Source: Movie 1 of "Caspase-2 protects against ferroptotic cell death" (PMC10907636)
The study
The authors use CRISPR/Cas9 and siRNA to remove caspase-2 from human cancer cells carrying mutant p53, treat them with drugs that induce ferroptosis (a non-apoptotic, iron- and lipid-peroxide-dependent cell death), and test whether caspase-2 affects the response.

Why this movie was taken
It is the control of a set of four live-imaging movies. The cells are H1299 p53R273H human lung cancer cells expressing Cas9 with caspase-2 intact, treated with erastin (2 µM according to the methods). A companion movie shows the caspase-2 knockout cells, and two others add propidium iodide as a death marker. This is a single greyscale transmitted-light view with no visible fluorescent marker. Printed magnification 20x, scale bar 50 µm. The legend states 18 h of imaging at one frame per 10 min, but the printed clock runs from about 3 h 30 min to 10 h 38 min over 353 frames, so the true frame interval is unsure.

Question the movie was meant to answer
How do control cells with caspase-2 look and behave over hours in erastin, do any die, and if so, when and with what changes in shape?

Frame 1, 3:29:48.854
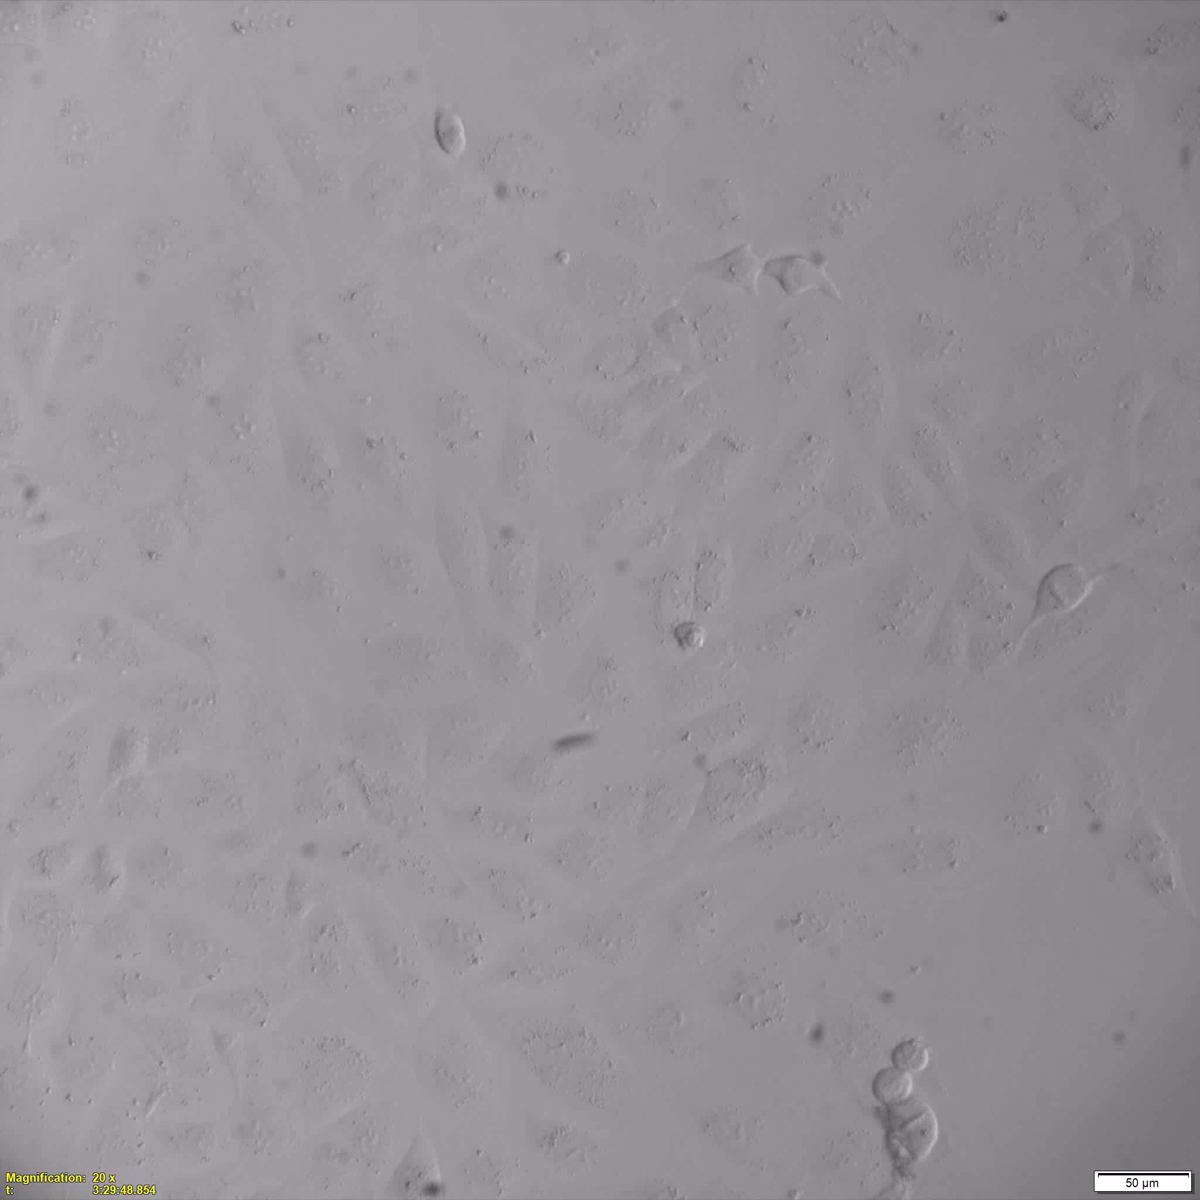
These H1299 lung cancer cells, which carry mutant p53 and still have caspase-2, form a nearly continuous adherent layer. Normally such cells import cystine through system xc⁻ (SLC7A11) and use it to make glutathione, which GPX4 needs to detoxify lipid peroxides in membranes. Erastin blocks the import; from other work, glutathione then falls, iron-driven peroxidation spreads through membrane lipids, and the cell eventually swells and ruptures. In other cells, accumulated mutant p53 lowers SLC7A11 expression, leaving less reserve (PMC5379068). The movie sets the baseline against which caspase-2 loss is judged.

At about 3.5 h on the clock, which may not equal time in drug, most cells still look intact. They lie flat and well spread, so thin that their edges barely show in transmitted light, with vesicles and other granules gathered around the nuclei. Their adhesions and cytoskeleton are evidently holding, and any peroxidation under way has not yet changed their shape.

A few cells stand out as thicker. A rounded cell tethered by two thin processes holds an oblique bar across its middle, most likely chromosomes aligned for mitosis. A small compact cell near the centre and a cluster of rounded bodies at the sparse edge are less clear: dividing, loosely attached or already dying, which one frame without a death marker cannot separate.

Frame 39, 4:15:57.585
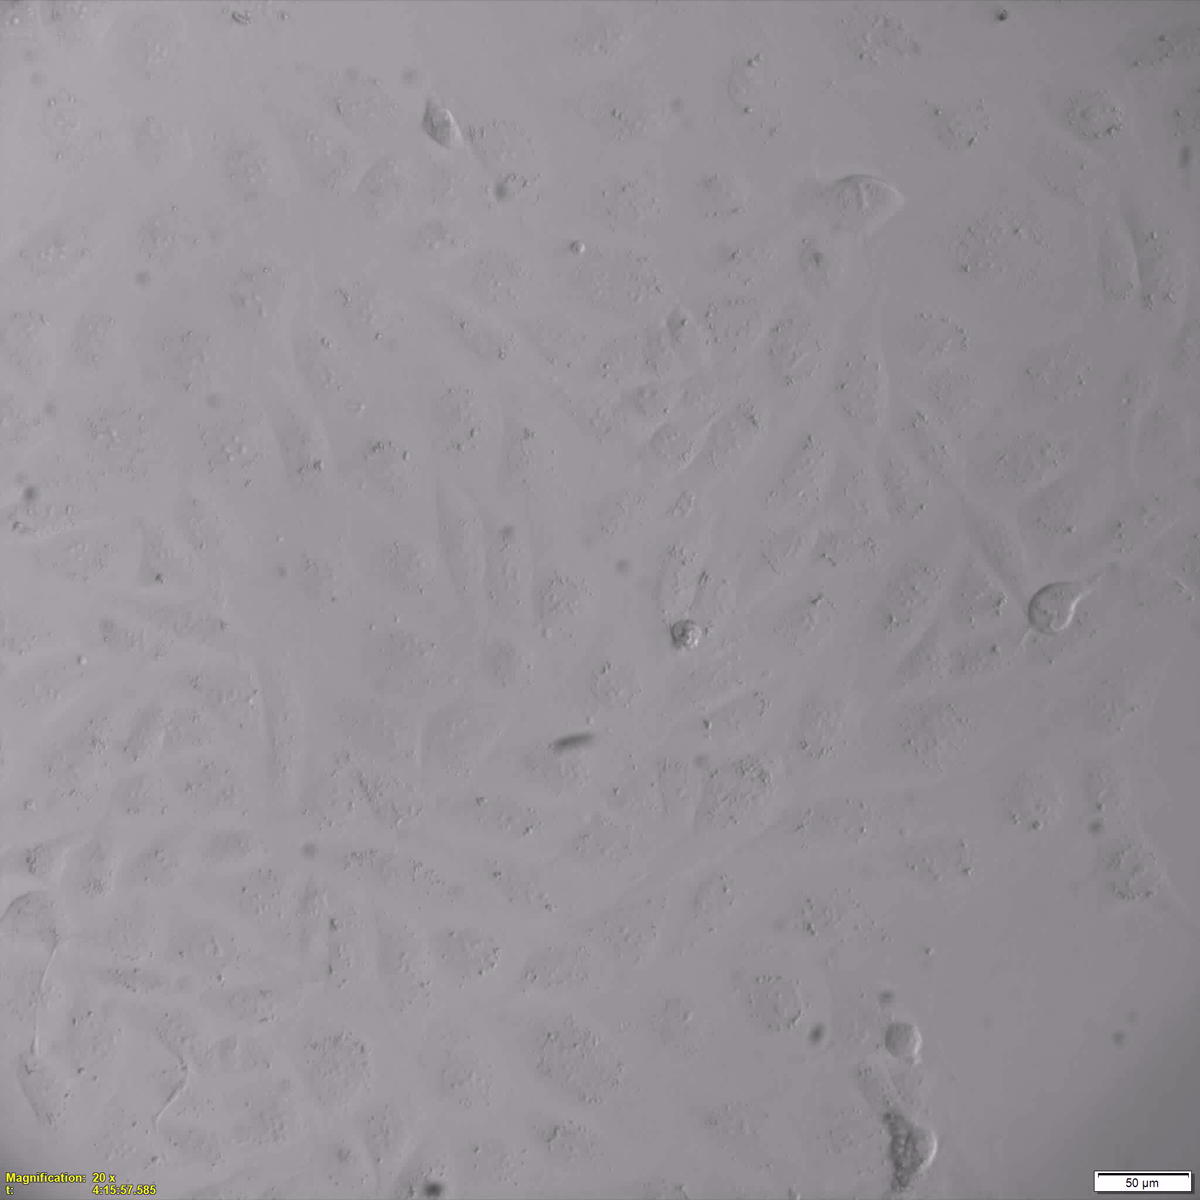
The layer is alive, motile and already dividing, with no ferroptotic wave after another 46 minutes on the clock. The flat cells shift position and change outline but keep their granular perinuclear regions.

Two cells are in mitosis. The tethered cell draws in its lower process and rounds, and from about 3:58 its chromosome bar bends into three arms. A three-armed plate suggests a spindle with three poles, probably from extra centrosomes, which are common in cancer cells. Near the top, a flat cell contracts within minutes and now holds a straight bar behind a broad curved edge, so its edge reflects mitotic rounding rather than crawling. Condensing and aligning chromosomes needs ATP and an intact cell, so any glutathione loss is still tolerated here. A cell at the lower left also thickens behind a curved edge, through contraction of unknown cause.

Other thick cells flatten. The angular pair seen earlier blends into the layer, and in the sparse-edge cluster two of the rounded cells elongate and settle into flatter, granular forms while a third stays round. This argues against death for those cells and fits respreading, perhaps after division, though no division was seen. The small compact cell stays rough and unspread.

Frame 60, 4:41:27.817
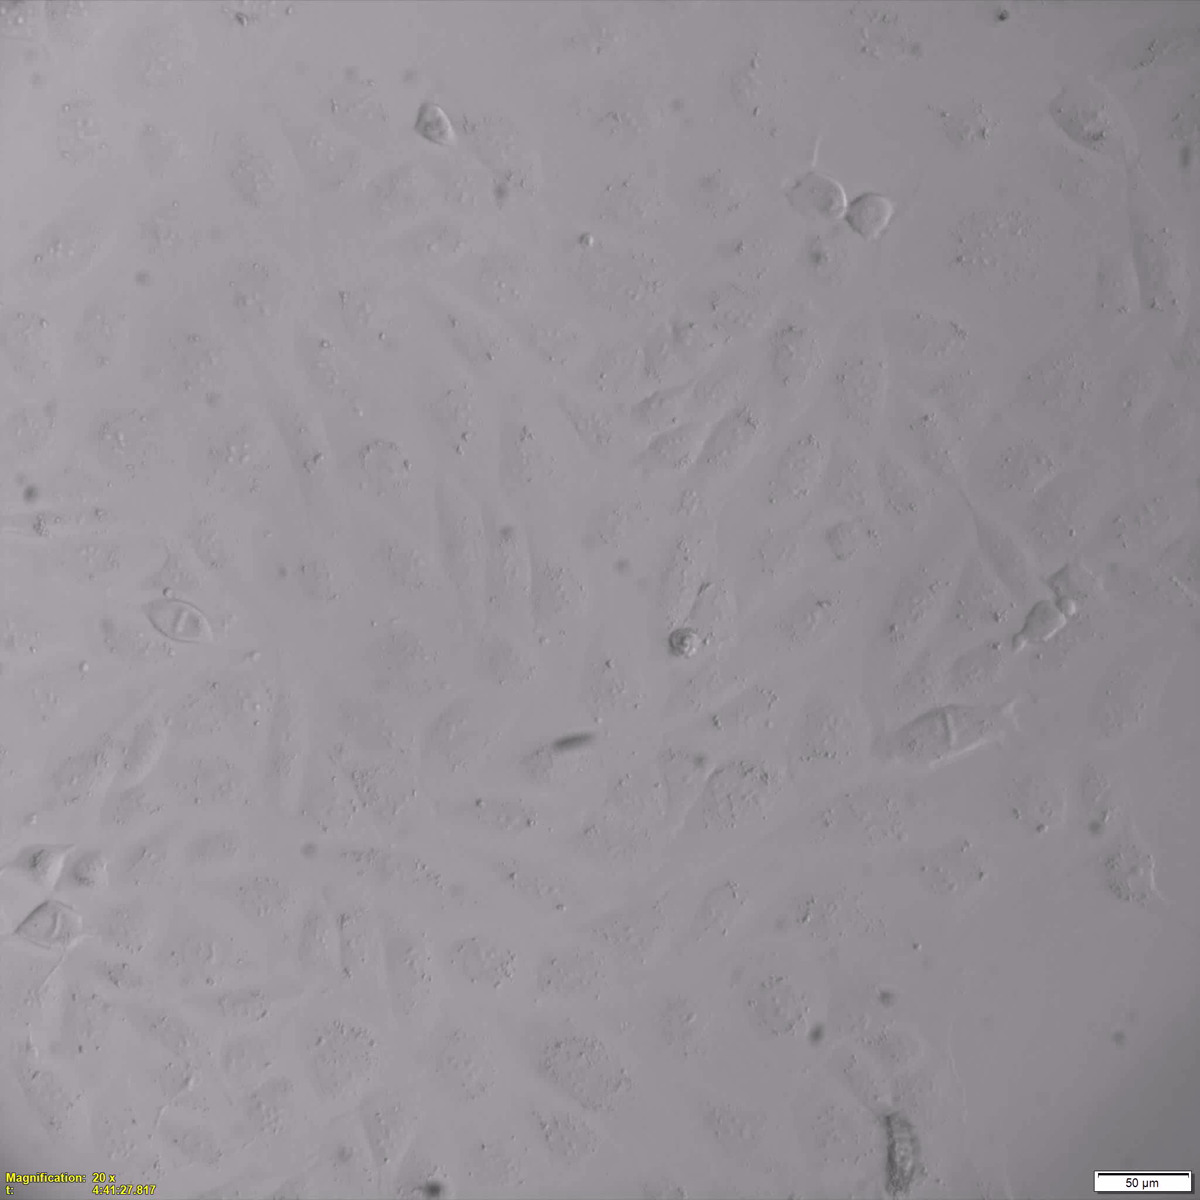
The cell layer is clearly proliferating: over 25 minutes, two cells complete division in erastin. The tethered cell loses its three-armed plate at about 4:23 and cleaves by 4:28 into two large daughters, with a small round lobe held between them. After such a plate the lobe may be a third, small product of a tripolar division, though a persistent bleb would look the same. The fan-shaped cell keeps its straight bar for about 20 minutes, separates it into two at about 4:38 and furrows within four minutes, an ordinary bipolar anaphase.

At least three other cells now carry a smooth bar across the middle, two at the left and a large spindle-shaped one at the lower right, most likely chromosomes aligned at metaphase. Plates that form and resolve within tens of minutes suit normal mitosis and favour the printed clock over 10-minute frames.

Building spindles and cleaving needs ATP and a sound membrane, so any lipid peroxidation is still below the damaging level in these cells. At the sparse edge, the last round cell flattens, while its dark granular neighbour narrows, its fate unclear. At the left, a thick cell beside one of the mitotic cells stretches on a thin process as a gap opens next to it.

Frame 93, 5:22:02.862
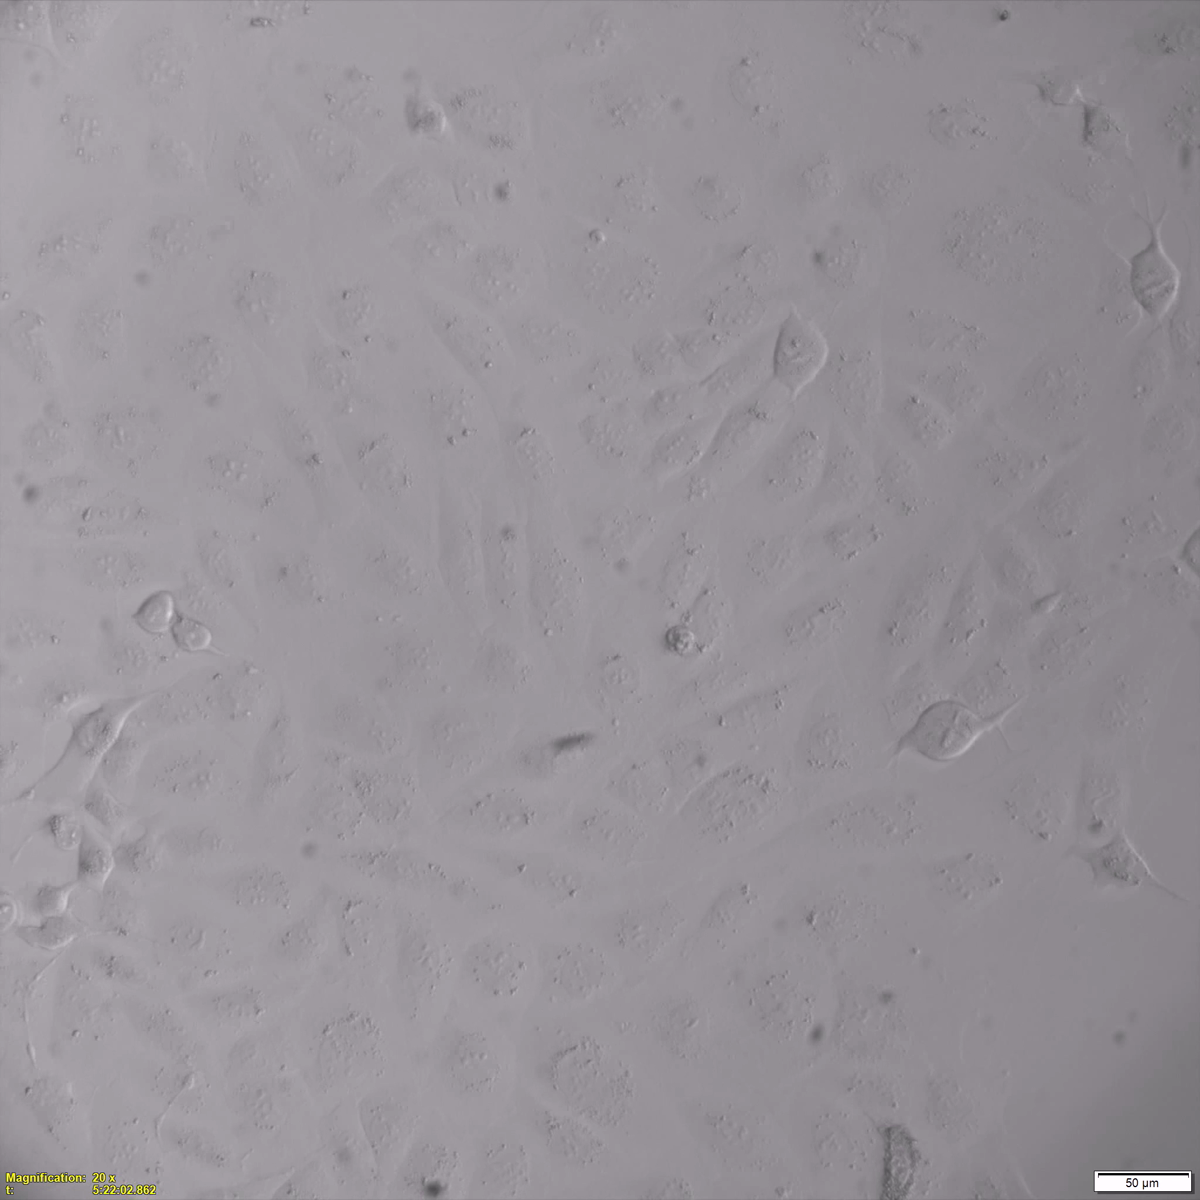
The first probable death occurs in erastin while the layer goes on dividing. In the left cluster, a small contracted cell raises a clear envelope around its granular contents from about 5:09, then loses it by 5:16 and stays as a small granular remnant. Swelling followed by sudden loss of the envelope fits water entry and membrane rupture after lipid peroxidation, as reported for ferroptotic cells elsewhere (PMC10987646), although another lytic death could look the same. Beside it, a swollen round cell cut by the field edge turns granular inside.

At the left, another flat cell draws into a thick spindle with long processes, and gaps open around the clustered cells, so adhesion is failing locally. At the sparse edge, a granular cell becomes angular, trailing a thin fibre.

Three more cells divide within about 40 minutes: two metaphase cells at the left lose their bars and cleave within minutes, one of them right next to the dying cell, and a third near the top right splits too. Earlier daughters have largely flattened. The large lower-right cell rounds up and its bar branches into several arms, which suggests a multipolar spindle. A cell at the far right and one right of and above the centre have formed bars.

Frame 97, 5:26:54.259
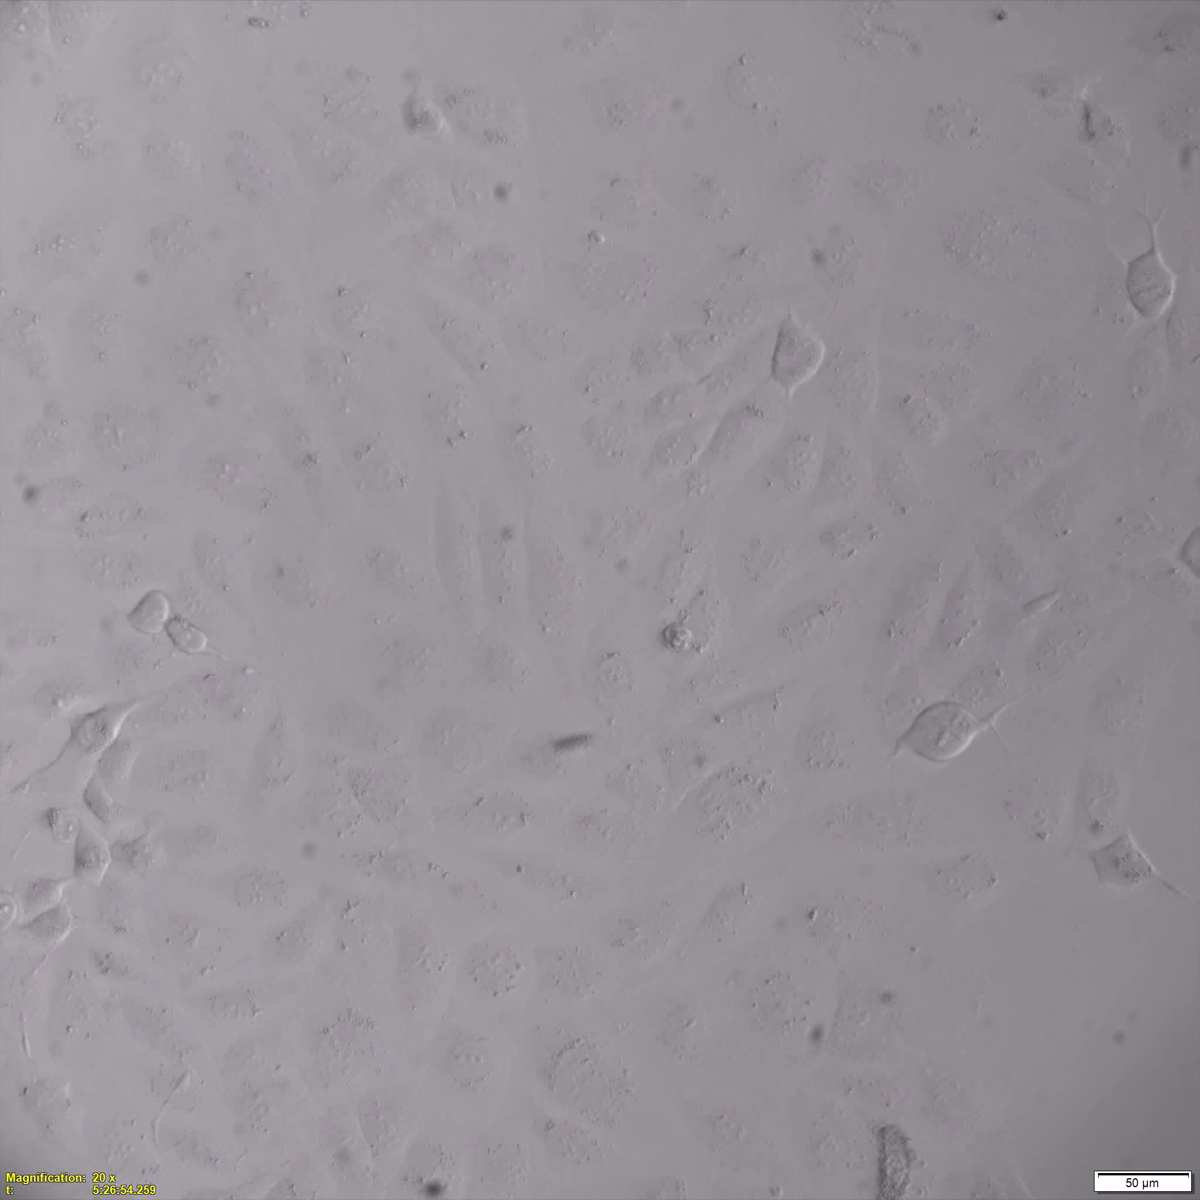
Damage stays confined to the left cluster over five minutes on the clock, with no new cleavage anywhere. The cell that collapsed there remains a small granular body with a bright inclusion and does not recover, which supports death. The round cell cut by the field edge keeps a granular centre inside a shrinking clear rim, so it may be following. Neighbouring cells sharpen along their gaps, and the granular sparse-edge cell draws into a more compact polygon. Actomyosin contraction probably drives this, whether as a response to injury or to lost contact.

At the left, the two newest daughters remain paired but become less round: one turns angular and the other lengthens along its thin process. This fits early re-adhesion, as mitotic cortical tension relaxes and actin pushes the edge out again.

Among the mitotic cells, the thick one right of and above the centre loses its bar, probably as its chromosomes separate in anaphase. The large lower-right cell still holds its branched chromosome mass in a rounded body, and the far-right cell keeps its bar. Five minutes is too short to call either one arrested.

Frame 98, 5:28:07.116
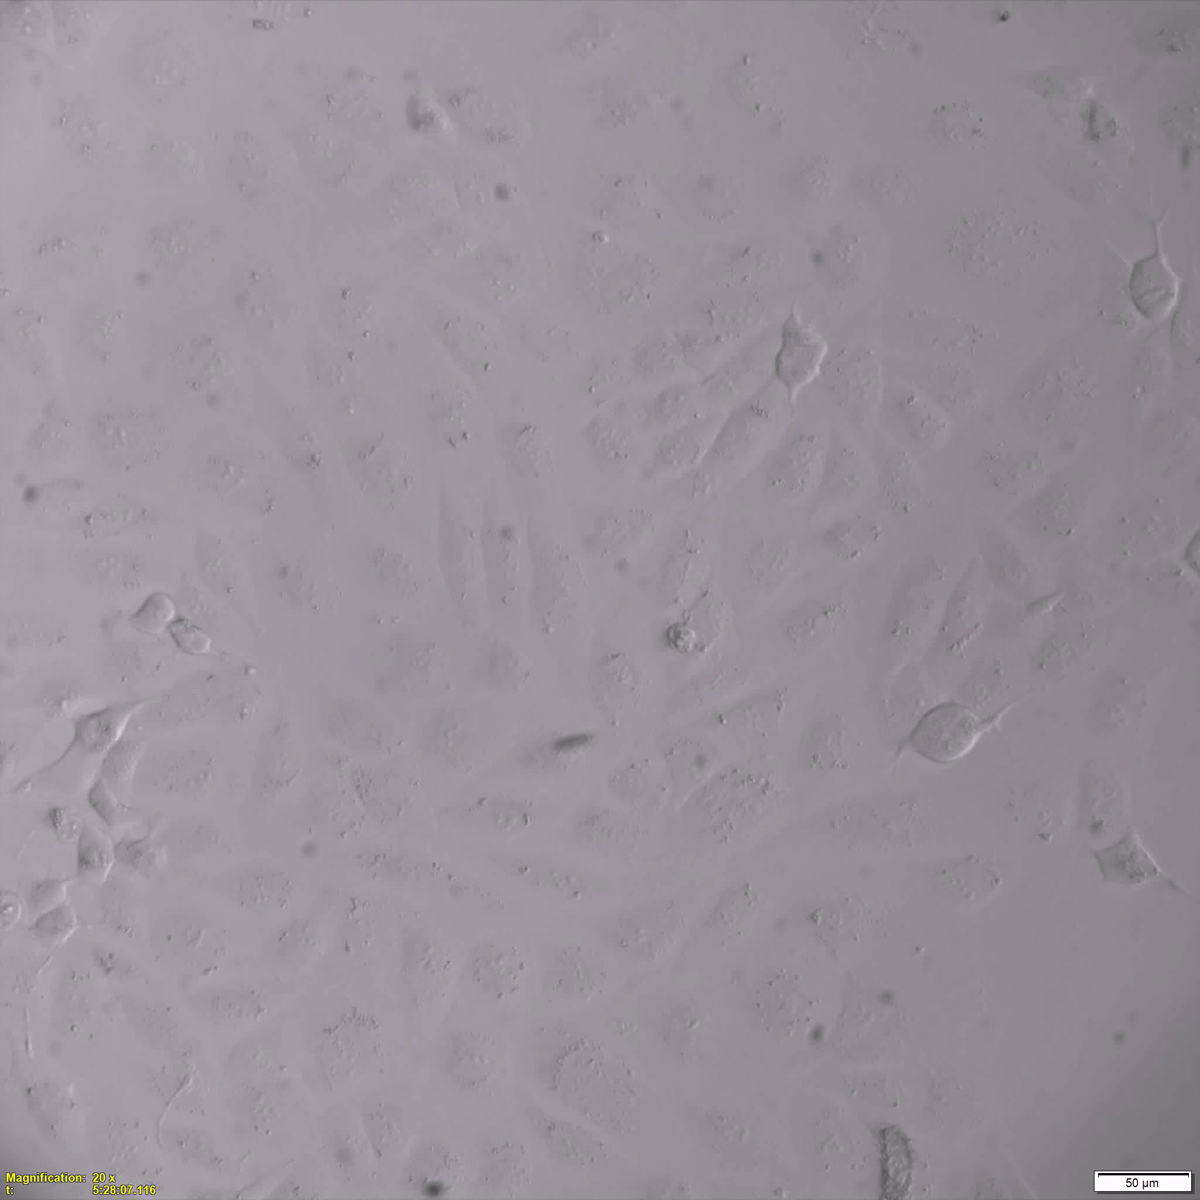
Mitosis moves on while the rest of the layer barely changes over this 73-second interval. The thick cell right of and above the centre, which has just lost its chromosome bar, now indents on both sides of its middle while its short attachments hold. This is most likely the actomyosin ring starting its furrow soon after anaphase, although two separate daughters are not yet visible.

The large rounded cell at the lower right has not cleaved. Its branched chromosome mass looks fainter, which would fit the start of anaphase, but a slight focus change could do the same within one frame. The mitotic cell at the far right still shows its bar, so it has not moved on.

The paired daughters and the retracted cells in the left cluster keep their forms, so contraction there is slow or paused. The granular remnant in that cluster is unchanged, and no further cell collapses in this interval. Probable death under erastin is thus still limited to the left cluster.

